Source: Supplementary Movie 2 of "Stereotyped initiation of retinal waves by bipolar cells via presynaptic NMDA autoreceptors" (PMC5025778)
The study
The authors image and record from the retina of living zebrafish larvae, mainly around 2.5-3.5 days post-fertilization, to study spontaneous activity in bipolar cells and its mechanism.

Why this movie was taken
It is part of the basic description of bipolar cell activity, with no drug or stimulation mentioned. The larva is 3 days post-fertilization, Tg(Gal4-VP16xfz43,UAS:GCaMP1.6): most bipolar cells express Gal4 and so the calcium sensor GCaMP1.6 (brighter when calcium rises). In vivo two-photon imaging, single panel, shown in pseudocolour; no colour bar is visible, but blue is probably low and red/white high, possibly as change in fluorescence. Bipolar cell axon terminals lie in the inner plexiform layer and their somata in the inner nuclear layer; neither is labelled in the frames shown. In the paper's figures dorsal is up and temporal right; presumably the same here. The printed clock runs from 0.6 to 718.8 s, about 0.56 s per frame if evenly spaced. Replay 40 frames/s. No scale bar visible.

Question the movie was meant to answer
Does calcium change spontaneously in the bipolar cells, and if so where, when and over what extent?

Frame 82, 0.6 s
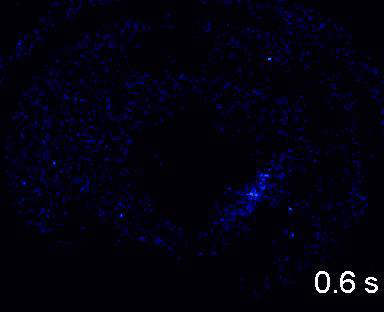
The bipolar cells of this 3-day-old retina are mostly at rest, with one local group probably already active. These glutamatergic interneurons have their somata in the inner nuclear layer and send axons into the inner plexiform layer, where they contact amacrine and ganglion cells. In the mature retina they relay photoreceptor signals. At 3 days, photoreceptors and ribbon synapses are only just maturing, so any calcium change without a stimulus could come from the bipolar cells themselves or from their immature circuit. In bipolar cells generally, depolarization opens L-type calcium channels at the axon terminal, and calcium entry drives glutamate release, so GCaMP1.6 here reports something close to synaptic output. The movie asks whether calcium rises spontaneously, and whether it stays within single terminals or involves many cells together.

Retinal tissue curves around a dark centre, probably the lens and unlabelled inner retina. GCaMP1.6 signal is low and speckled across most of it, but a band along the inner, presumably ventrotemporal, side is moderately raised. That band spans more than one terminal's width, suggesting several neighbouring cells share elevated calcium; a single frame cannot tell whether it is rising, falling or steadily bright. The few isolated bright points could be single terminals or noise.

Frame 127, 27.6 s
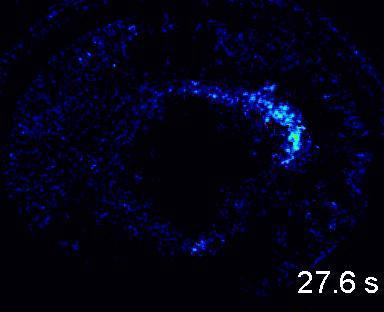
The bipolar cells produce a large, coordinated calcium event that travels along the retina as a wave. The first ventrotemporal rise is gone by 4.2 s, so it was a transient, and the cells then stay near baseline apart from a faint ventrotemporal rise around 11-12 s. The same terminals rise clearly again at 20.4 s. By 22.2 s activity reaches the start of temporal retina, by 24.0 s temporal and dorsotemporal terminals are brightest while the ventrotemporal ones fade, and at 27.6 s the active arc runs from temporal into dorsal retina, with a small separate ventral patch. Each region takes over from its neighbour within about 2 s, so this is ventral-to-dorsal travel rather than two separate events.

The active strip is narrow and borders the dark centre, as expected for axon terminals in the inner plexiform layer; the soma region outside it changes little. Many neighbouring terminals are therefore probably releasing glutamate together. In mouse glutamatergic waves both extrasynaptic glutamate and gap junctions recruit the next cells (PMC4861735); this movie cannot distinguish them, or show whether bipolar cells start the wave.

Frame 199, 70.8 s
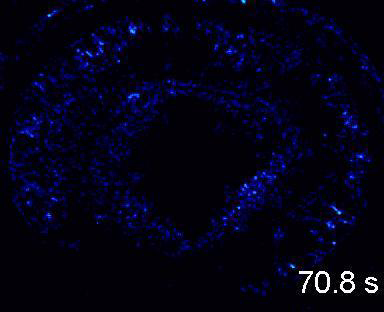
The bipolar terminals clear the wave's calcium, while ventrotemporal terminals go on producing small local rises. By 34.8 s the temporal arc is almost back to baseline, with a faint remnant at its dorsotemporal part; this late decay fits the ventral-to-dorsal order. Calcium entry has evidently stopped there, and pumps and exchangers probably remove what is left; sensor kinetics also shape the decay.

The ventrotemporal terminals are already rising again at 34.8 s, only about 14 s after they led the wave, and do so weakly near 43 s, clearly at 53-55 s and again at 70.8 s. Each rise lasts a few seconds, spans several neighbouring terminals and is not seen to engage the dorsal arc. This region is therefore repeatedly active by itself, perhaps a favoured starting site, and any refractoriness left by the wave is short there. What varies is whether activity spreads.

Scattered points around the outer retina also brighten, but so diffusely that slight tissue movement is as likely as calcium in somata or dendrites.

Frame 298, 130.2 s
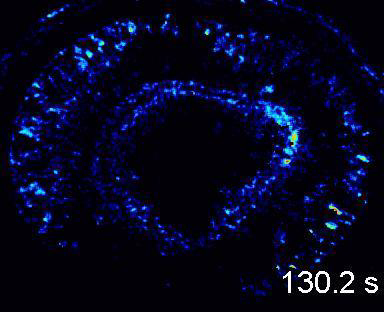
The bipolar terminals produce a second strong, coordinated calcium event by 130.2 s, after a series of local rises that do not spread far. Ventral terminals rise around 74-78 s, and ventrotemporal ones near 90.6, 101.4 and 114 s, each for only a few seconds. These are probably depolarizations that fail to recruit the dorsal neighbours.

At 123.0 s the inner plexiform layer is quiet. Ventrotemporal terminals rise at 126.6-128.4 s, and by 130.2 s activity has moved into the temporal and dorsotemporal arc while the ventrotemporal signal is weaker. The new event therefore grows out of a ventrotemporal rise and travels ventral-to-dorsal, as the first wave did. Calcium and probably glutamate release again rise across many neighbouring terminals. The leading rise is not obviously different from those that failed, so spread may depend on the state of the cells farther along.

Outer-retinal spots brighten slowly at fixed positions around the eye, without following the terminal events. Gradual tissue drift explains this better than bipolar firing, though slow somatic calcium remains possible.

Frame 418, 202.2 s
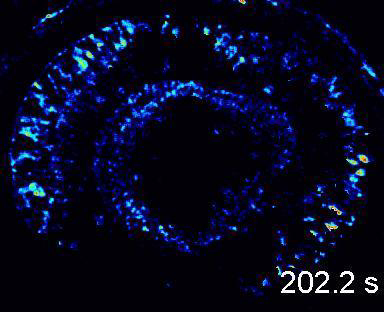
The bipolar terminals carry this calcium wave from temporal into dorsal and dorsonasal retina, then recover, while ventrotemporal terminals resume small local rises. Activity spreads from the temporal arc at 130.2 s to dorsal terminals by 133.8 s and the dorsonasal side by about 137 s, one continuous front in the ventral-to-dorsal direction. Calcium rises through most of the inner plexiform layer's depth, including both faint strata visible at rest; this line labels bipolar cells with ON and OFF terminals (PMC3224687), so both probably take part.

Recovery follows the same order: temporal terminals fade first, by about 144-146 s, and dorsal ones a few seconds later, leaving the layer near rest at 153.6 s. A round structure just outside the layer stays bright, falls to half in about 20 s and is nearly gone by 200 s. It is probably a soma, clearing calcium more slowly because of its larger volume, though its cell type is uncertain.

From 148 s ventrotemporal and ventral terminals rise again about every 10 s (near 159, 168, 177, 186 and 195 s) without engaging the dorsal arc. A large wave therefore does not silence this region for long.

The outer-retinal spots keep brightening gradually, still most consistent with drift.

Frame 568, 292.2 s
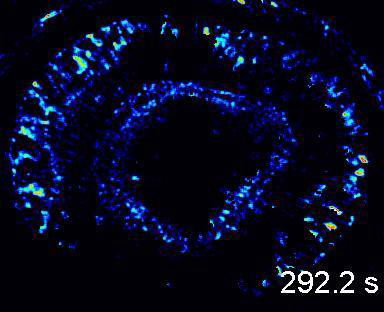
The bipolar terminals keep producing local calcium rises in the ventrotemporal inner plexiform layer, and one of them spreads part of the way along the retina. Ventrotemporal terminals rise near 214.8, 229, 240, 253, 267, 280 and 292.2 s, with ventral ones joining at times. Most of these last about 4 s and stay local, which strengthens the idea of a favoured initiation site, perhaps because cells there are more excitable or more tightly coupled.

The rise at 214.8 s moves into the temporal terminals by 218.4 s and stops. The one at 267.0 s goes farther: temporal terminals are active by 270.6 s and dorsotemporal ones at 272.4-274.2 s, and all are back near rest by about 277 s. This small event follows the same path as the large waves but dies out before dorsal retina. Spread is therefore graded, from local rises through partial waves to full ones, rather than all-or-none.

The faint dorsal brightening persists in both strata throughout, so it is probably resting sensor fluorescence shifted by drift, not a calcium event.

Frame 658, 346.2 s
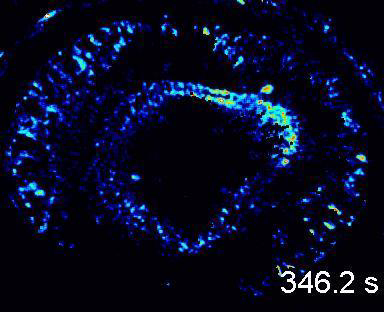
The bipolar terminals produce another large calcium event, which grows out of one of their recurrent ventrotemporal rises. Those terminals rise near 308, 319 and 330 s without spread, as before. At about 323 s a small dorsonasal group also rises alone for a few seconds, so local activity is not confined to ventrotemporal retina.

The ventrotemporal rise at 337.2 s does spread: temporal terminals are active at 340.8 s, dorsotemporal ones by 342.6-344.4 s, and by 346.2 s calcium is high along the temporal and dorsotemporal arc and is rising in dorsal retina, while ventrotemporal terminals are near baseline. The crossing is continuous, so this is a travelling ventral-to-dorsal wave.

Both strata are active again, so presumed ON and OFF terminals are probably recruited together. The round soma just outside the layer, seen earlier, also brightens as the front passes; its dimness from 301 to 341 s fits the absence of any full wave then. Ventrotemporal cells therefore often depolarize without full spread, with propagation probably depending on how many neighbours are excitable, or past refractoriness.

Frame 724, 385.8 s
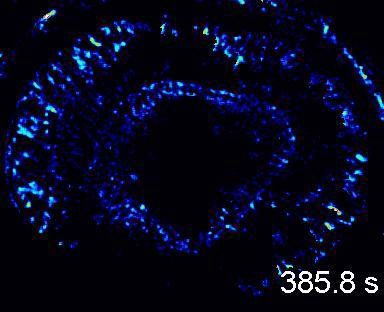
The calcium wave moves on from temporal into dorsal retina and then dies out. At 346.2 s the temporal and dorsotemporal terminals are most active; by 348-350 s dorsal ones join them, and by 353.4 s the temporal terminals have largely cleared their calcium while dorsal ones, toward the dorsonasal side, are still high in both strata. This handover within one continuous event shows the wave travelling, with each region apparently recruiting the next as it recovers itself.

By 358.8 s only a dorsal remnant is left, and by 366.0 s the dorsal terminals are near rest. The nasal terminals never join, perhaps because the drive weakens or cells there are less excitable or less coupled. The round soma outlasts the terminals and is back to its resting level by about 384 s.

Ventrotemporal terminals are active again by 360.6 s, before the dorsal part has fully recovered, and rise once more near 371-373 s and 382 s, each time as strongly as or not far below their usual local rises. None spreads into the dorsal arc. The starting region therefore recovers within about 23 s of leading a wave, and failure to spread fits slower recovery farther along, or simply weak drive.

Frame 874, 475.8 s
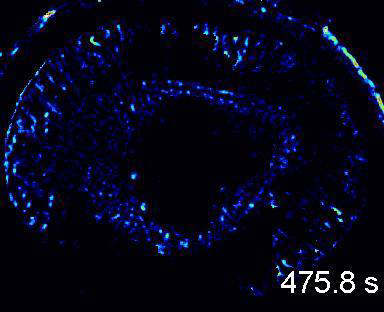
The bipolar terminals keep raising calcium locally in the ventrotemporal inner plexiform layer, about every 8-18 s, but no full wave follows. Clear rises come near 400.2, 414.6, 429, 445.2, 457.8 and 470.4 s, each lasting a few seconds. The one at 400.2 s is the strongest: it spans many neighbouring terminals from ventral retina and moves into temporal terminals by 402-404 s, where it stops. Dorsotemporal and dorsal terminals stay low throughout.

These cells can therefore depolarize again within roughly 10 s, whereas full waves so far began about 105 and 210 s apart. That fits frequent local initiation with spread gated downstream, perhaps by how excitable the dorsotemporal cells are. The repeated timing could reflect a pacemaker-like property of cells there, or a small, easily triggered network; the intervals are irregular, so a strict clock is unlikely.

Nasal outer-retinal spots now dim as the thin eye margin sharpens, strengthening the drift explanation over slow bipolar calcium changes.

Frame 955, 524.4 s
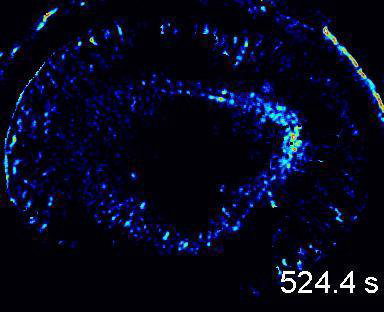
The bipolar terminals launch another large calcium event, about 180 s after the last one began, and again it starts from ventrotemporal retina. Ventrotemporal terminals rise at 488.4 s, ventral ones at 492-494 s, ventrotemporal ones at 499-501 s and weakly near 510 s, all without spreading far; the whole layer is quiet at 515.4 s.

A further rise begins in ventral and ventrotemporal terminals at 519.0 s and is strongest toward temporal retina at 520.8 s. Temporal terminals are active by 522.6 s, and at 524.4 s calcium is highest in them, extends through dorsotemporal retina and reaches the start of the dorsal part, while ventrotemporal terminals have fallen back. This is the same ventral-to-dorsal order as in the earlier waves. The rise that starts it is no larger than several that failed, so recruitability farther along, perhaps recovery from refractoriness, probably sets the outcome.

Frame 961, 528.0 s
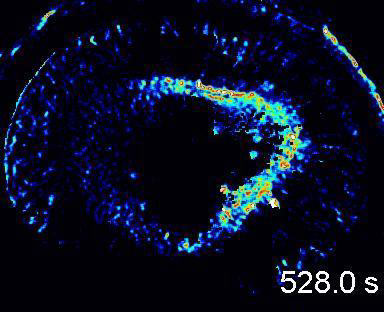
The bipolar terminals turn this event into the broadest calcium wave so far, and it now spreads in two directions. Temporal and dorsotemporal terminals, already active at 524.4 s, rise further as dorsal ones ignite in both strata by 526.2 s; by 528.0 s activity reaches dorsonasal retina, continuing the usual ventral-to-dorsal order. Ventrotemporal terminals, which led the event at 519-521 s and had fallen by 524.4 s, rise a second time, weakly at 526.2 s and strongly by 528.0 s, several times higher than before. The wave therefore also runs back into the region where it began, and extends toward ventral retina.

These cells fire again within about 8 s, so any refractoriness after their own small rise is brief, and strong drive from active neighbours, perhaps accumulated glutamate, can overcome it. A separate second start in ventrotemporal retina is also possible. Neighbouring regions now overlap in time, probably releasing glutamate together, while nasal terminals stay low.

Round spots just inside the layer and one outside its ventrotemporal edge also brighten, possibly somata or processes, though low resting fluorescence could exaggerate them.

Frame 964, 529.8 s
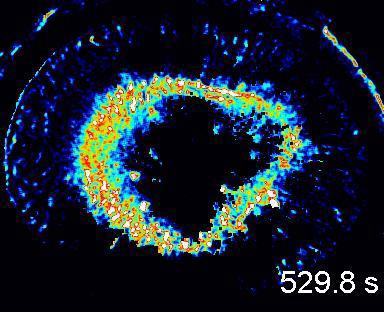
The wave now takes in the whole retina: nasal terminals, silent in every earlier event, raise calcium within 1.8 s and close the ring of activity through the inner plexiform layer. Dorsonasal and ventral terminals were already active or beginning to rise at 528.0 s, so two fronts may have met nasally. However, the nasal arc fills faster than earlier spread from temporal to dorsal retina, and near-synchronous recruitment is also possible. The earlier suggestion that nasal cells are simply less excitable or less coupled is too strong; they probably lacked sufficient drive, and long rest may have primed them.

Calcium rises across the layer's full depth, while temporal terminals remain active, so glutamate release probably overlaps around the eye. Outer-retinal spots stay in place and change little, arguing against movement. Round structures along the layer's inner nasal border also brighten strongly, possibly labelled somata receiving this output, though their identity is uncertain.

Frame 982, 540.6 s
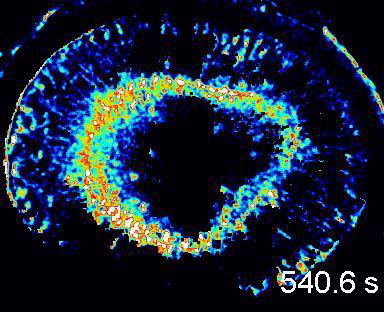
The bipolar terminals hold the whole retina in a prolonged calcium event, with only partial recovery by 540.6 s. Temporal terminals have now been raised for about 18 s, whereas an earlier wave left them largely cleared within about 7-9 s of their peak. Sustained calcium entry, perhaps driven by glutamate shared around the ring, or slow removal after an unusually large load could explain this. Recovery is uneven: ventrotemporal and temporal terminals weaken, dorsal and ventronasal ones hold near their peak, and nasal calcium falls more along the innermost edge of the layer than in its outer part.

From 531.6 s, radial processes appear across the nasal inner nuclear layer, probably bipolar axons and somata, and from about 535 s outer-retinal spots brighten around much of the eye. This fits calcium rising in terminals first and later in somata and dendrites, by slow local entry or diffusion; in another larva of this study the outer retina also brightens a few seconds after the terminals in each global wave. The spots were still in their pre-wave arrangement when this began, which argues against an abrupt movement, but the eye margin also brightens, so movement may contribute, and labelled cells other than bipolar cells are not excluded.

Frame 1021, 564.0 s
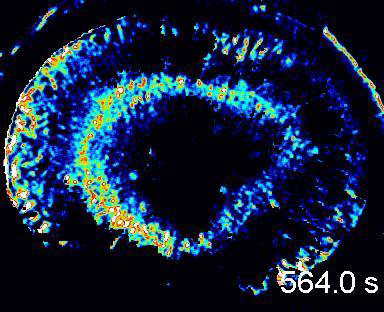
The bipolar terminals are slowly recovering from the retina-wide event, and no new wave starts. Calcium falls gradually while the pattern stays in place: temporal and ventrotemporal terminals come closest to rest, dorsal ones fade to an intermediate level, and nasal and ventronasal ones, among the last recruited, remain highest at 564.0 s. GCaMP1.6 is too fast to explain a decline lasting more than 20 s, so calcium probably stays raised through continued weak entry, overloaded extrusion or slow release from mitochondria. Some glutamate release could persist, but the signal cannot show how much.

The nasal outer retina does the opposite. Spots and short radial structures beside the eye margin brighten steadily, while the radial processes across the inner nuclear layer fade. This weakens the earlier idea of calcium simply diffusing from terminals toward dendrites. Delayed entry into bipolar dendrites, or a slow response in other labelled cells, remains possible, but so does a small focus shift, since these spots also brightened without a wave.

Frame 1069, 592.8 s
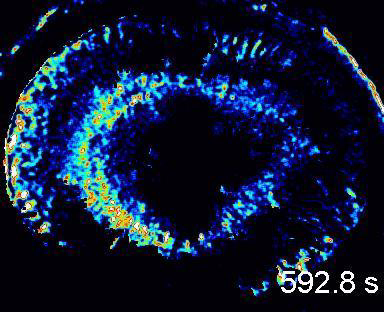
The bipolar terminals remain partly active in a retina-wide plateau, and no new wave starts. Calcium signal falls most in dorsal and dorsotemporal terminals, which now approach the level of temporal and ventrotemporal ones. Ventrotemporal terminals stop falling and stay well above their pre-wave level, and the nasal and ventronasal arc dims only slightly and keeps the same fine pattern. The diffuse signal between nasal strata thins, so the inner and outer rows of presumed ON and OFF terminals separate again dorsonasally.

A signal this steady, about a minute after nasal recruitment, is hard to explain by slow removal of the wave's calcium alone. The nasal terminals were very dim just before the wave and are now about ten times brighter, so resting fluorescence is an unlikely source; weak, continued calcium entry through depolarized terminals is more probable, although a slow focus shift may alter the fine detail.

Outer-retinal spots also dim gradually in place. Their rise and fall after the wave would fit a delayed dendritic response, or the eye settling back into position.

Ventrotemporal terminals show no separate local rise, although these had recurred about every 12 s. They may be held too depolarized to produce one, or small rises may be hidden on the plateau.

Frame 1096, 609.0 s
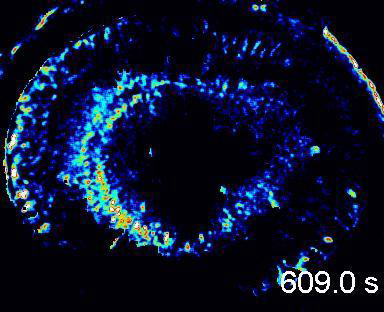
The bipolar terminals drift further toward rest, with no wave or clear local rise. Dorsal and dorsotemporal terminals dim most, to about half, and temporal ones are close to baseline. Ventrotemporal terminals, level until about 603 s, have just begun to fall, and so has the nasal arc. In mid-nasal retina the outer row dims while the inner row holds, so the presumed ON and OFF strata separate more clearly; here presumed OFF terminals give up their calcium sooner. Ventronasal terminals remain brightest.

The nasal outer retina and the short radial structures in dorsal outer retina dim alongside the terminals, while a few isolated temporal spots sharpen or brighten. A gradual focus shift may account for such spots, but the parallel dimming of terminals and outer retina fits a shared loss of calcium. The remaining nasal signal therefore probably still reports raised terminal calcium, with some continuing glutamate release possible.

Ventrotemporal terminals have shown no separate rise since the retina-wide wave, unlike after the earlier waves, when local rises resumed within about 5-15 s of the wave's passing. Their own sustained elevation may prevent or hide such rises.

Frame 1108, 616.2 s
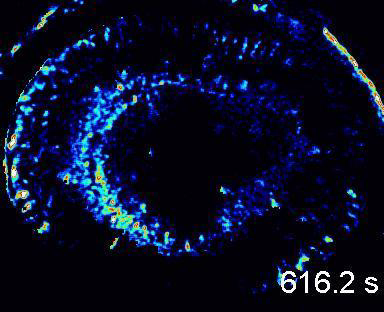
The bipolar terminals now lower their calcium faster and all around the inner plexiform layer, and no wave or local rise begins. Over these 7 s nasal and ventronasal terminals lose about a quarter of their signal, and ventrotemporal, dorsal and dorsonasal ones about a third or more, after long being steady or falling slowly. Dorsonasal terminals dim enough for the presumed ON and OFF rows to stand apart. Ventronasal terminals, still the brightest, keep the same fine pattern, as expected if calcium is falling in terminals that have not moved.

A decline that quickens in widely separated regions at nearly the same time is hard to explain by each terminal clearing its own leftover calcium, which should slow down. It suggests that a sustained drive shared around the ring is ending. The nasal outer retina dims too, by about a quarter, although its brightest spots change less, perhaps because they are near the top of the display range. This parallel loss fits calcium falling in bipolar somata or dendrites as well, though a small focus shift remains possible.

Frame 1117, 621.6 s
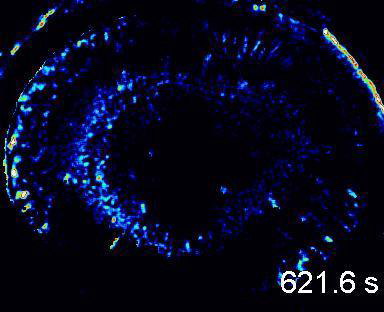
The nasal and ventronasal terminals now lose their raised calcium signal rapidly, as the retina-wide plateau ends. Both presumed ON and OFF rows lose about half their signal over 5 s, more than over the preceding 7 s, until the ventronasal band is broken into separate moderate points. Ventrotemporal and dorsal terminals fall in the same few seconds and are already close to rest, so the end comes at nearly the same time around the ring, last nasally. No wave or local rise begins.

The fall is strongest in the inner plexiform layer: the brightest nasal outer-retinal spots, the dorsal radial structures and a small spot just outside the ventronasal layer stay in place, and the nasal outer retina as a whole dims by only about a fifth. This favours real calcium loss in terminals over movement. Passive clearance should slow as calcium falls, so the quickening suggests that a weak, sustained entry, perhaps through L-type channels in still-depolarized terminals, is now shutting off. The near-common timing suggests that whatever held the terminals depolarized was shared, such as extracellular glutamate or electrical coupling. A small tilt of the focal plane remains possible.

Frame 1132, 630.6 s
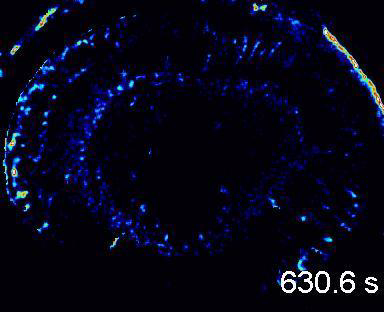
The nasal and ventronasal terminals complete their recovery, ending a calcium elevation that lasted about 95 s after they joined the retina-wide wave. They are the last and were the highest, but not the only ones: every region kept part of its signal until about the same time, and the others reached rest only some 4 s earlier. Most of the fall comes by about 627 s and then slows, as expected if the sustained entry proposed earlier has stopped and extrusion clears what remains. In the mid-nasal stretch the inner row dims first, leaving the outer row briefly as a thin line at 623.4 s. Presumed ON terminals may therefore clear sooner at the very end, although between 593 and 609 s it was the outer row that fell first, so there is no constant order.

The ventronasal band is now only weak, scattered points, while outer-retinal spots stay in place and dim less. This further favours real calcium loss over drift, though a slight focal tilt could contribute. Glutamate release has probably fallen too.

No wave or local ventrotemporal rise begins. Those terminals were themselves raised until about 620 s, so only the last 10 s count as a true silence.

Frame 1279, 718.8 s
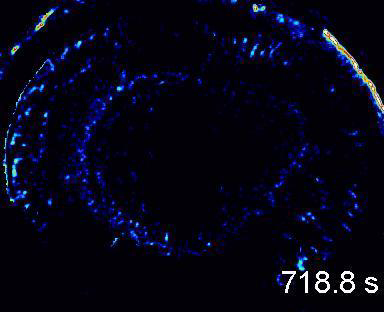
The bipolar terminals stay close to rest for most of the last 88 s, with no large wave, but they are not completely silent. Ventrotemporal terminals rise faintly at 636.0 s, and at 637.8-641.4 s nasal and ventronasal terminals brighten briefly together, nearly doubling their resting signal, before returning to rest by about 645 s. This is the first small rise seen in the nasal arc, so those cells can be active without a retina-wide wave. One more faint ventrotemporal rise comes at 670.2 s. Otherwise the nasal and ventronasal rows only flicker around a steady level, probably resting sensor fluorescence. Nasal outer-retinal spots keep dimming slowly without any terminal change, which fits drift or bleaching.

About 190 s have passed since the wave began, similar to earlier gaps between full waves, so their absence is not unusual. The near-absence of ventrotemporal rises, which had come about every 12 s, is more striking and fits lasting depression of initiation. However, the layer's fine pattern there no longer matches the pre-wave one, so the active terminals may have slipped out of the focal plane. Overall, calcium changes spontaneously here, from local ventrotemporal rises to waves of varying reach, one involving nearly the whole ring.

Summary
Bipolar cells carry signals from their dendrites to axon terminals in the inner plexiform layer, where calcium entry generally drives glutamate release. Here ventrotemporal terminals raised calcium locally again and again, more than forty times before 524 s: about every 12 s on average (5-23 s), for about 4 s each. Most of these rises stayed local; a few reached temporal (214.8-218.4, 400-404 s) or dorsotemporal terminals (267-274 s). Four led to large waves, at about 20, 127, 337 and 519 s, each passing from ventrotemporal to temporal, dorsotemporal and then dorsal terminals, with earlier regions recovering first in the first three. The fourth also ran back into ventrotemporal retina by 528.0 s and nearly closed the ring by 529.8 s. It then left all regions in a declining plateau, highest nasally, which ended almost together at about 610-625 s. Afterwards there were only faint local rises, one of them nasal (638-641 s). Neighbouring cells are probably recruited by spilled glutamate or gap junctions, both of which act in mouse glutamatergic waves (PMC4861735); this movie cannot distinguish them.

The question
Yes: calcium changes repeatedly in these cells with no stimulus mentioned, mainly in the inner plexiform layer, and involves groups of neighbouring terminals. Extent ranges from a ventrotemporal patch (0.6, 292.2 s) through partial waves (267-274 s) to the temporal-dorsal arc (142.8, 346.2 s) and nearly the whole ring (529.8 s). Large waves began irregularly, about 105, 210 and 180 s apart. Place, timing and travel are answered clearly, except that nasal recruitment at 528.0-529.8 s is too fast to follow. Somatic involvement is uncertain: one presumed soma rises with the waves, but outer-retinal changes mix with a slow change of focal plane. The movie does not show mechanism, exclude an effect of the imaging laser, or prove that bipolar cells start the waves.

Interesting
Ventrotemporal terminals were active every few seconds, yet about nine in ten rises produced no large wave, and rises resumed within about 5-15 s of each of the first three waves passing. This could mean that local excitability is high there while spread depends on whether cells farther along have recovered. I am confident of the hotspot in this larva, and three global waves in another larva of the study also began ventrotemporally; I am less sure of the gating. Local glutamate uncaging at varied times after a wave would test it.

The last wave kept terminals raised for about 90 s and then switched off nearly everywhere within about 15 s. The other larva's global waves lasted only about 20 s. This could be a shared sustained depolarization that finally ends. I am moderately sure, because the focal plane also shifted slowly. Terminal patch-clamp, glutamate imaging and an L-type blocker would test it.

Local rises almost vanished after that wave. Initiation may be depressed by a very large event, or the active terminals may have left the focal plane. One example makes this tentative; comparing wave size with later event rates in stable recordings would test it.

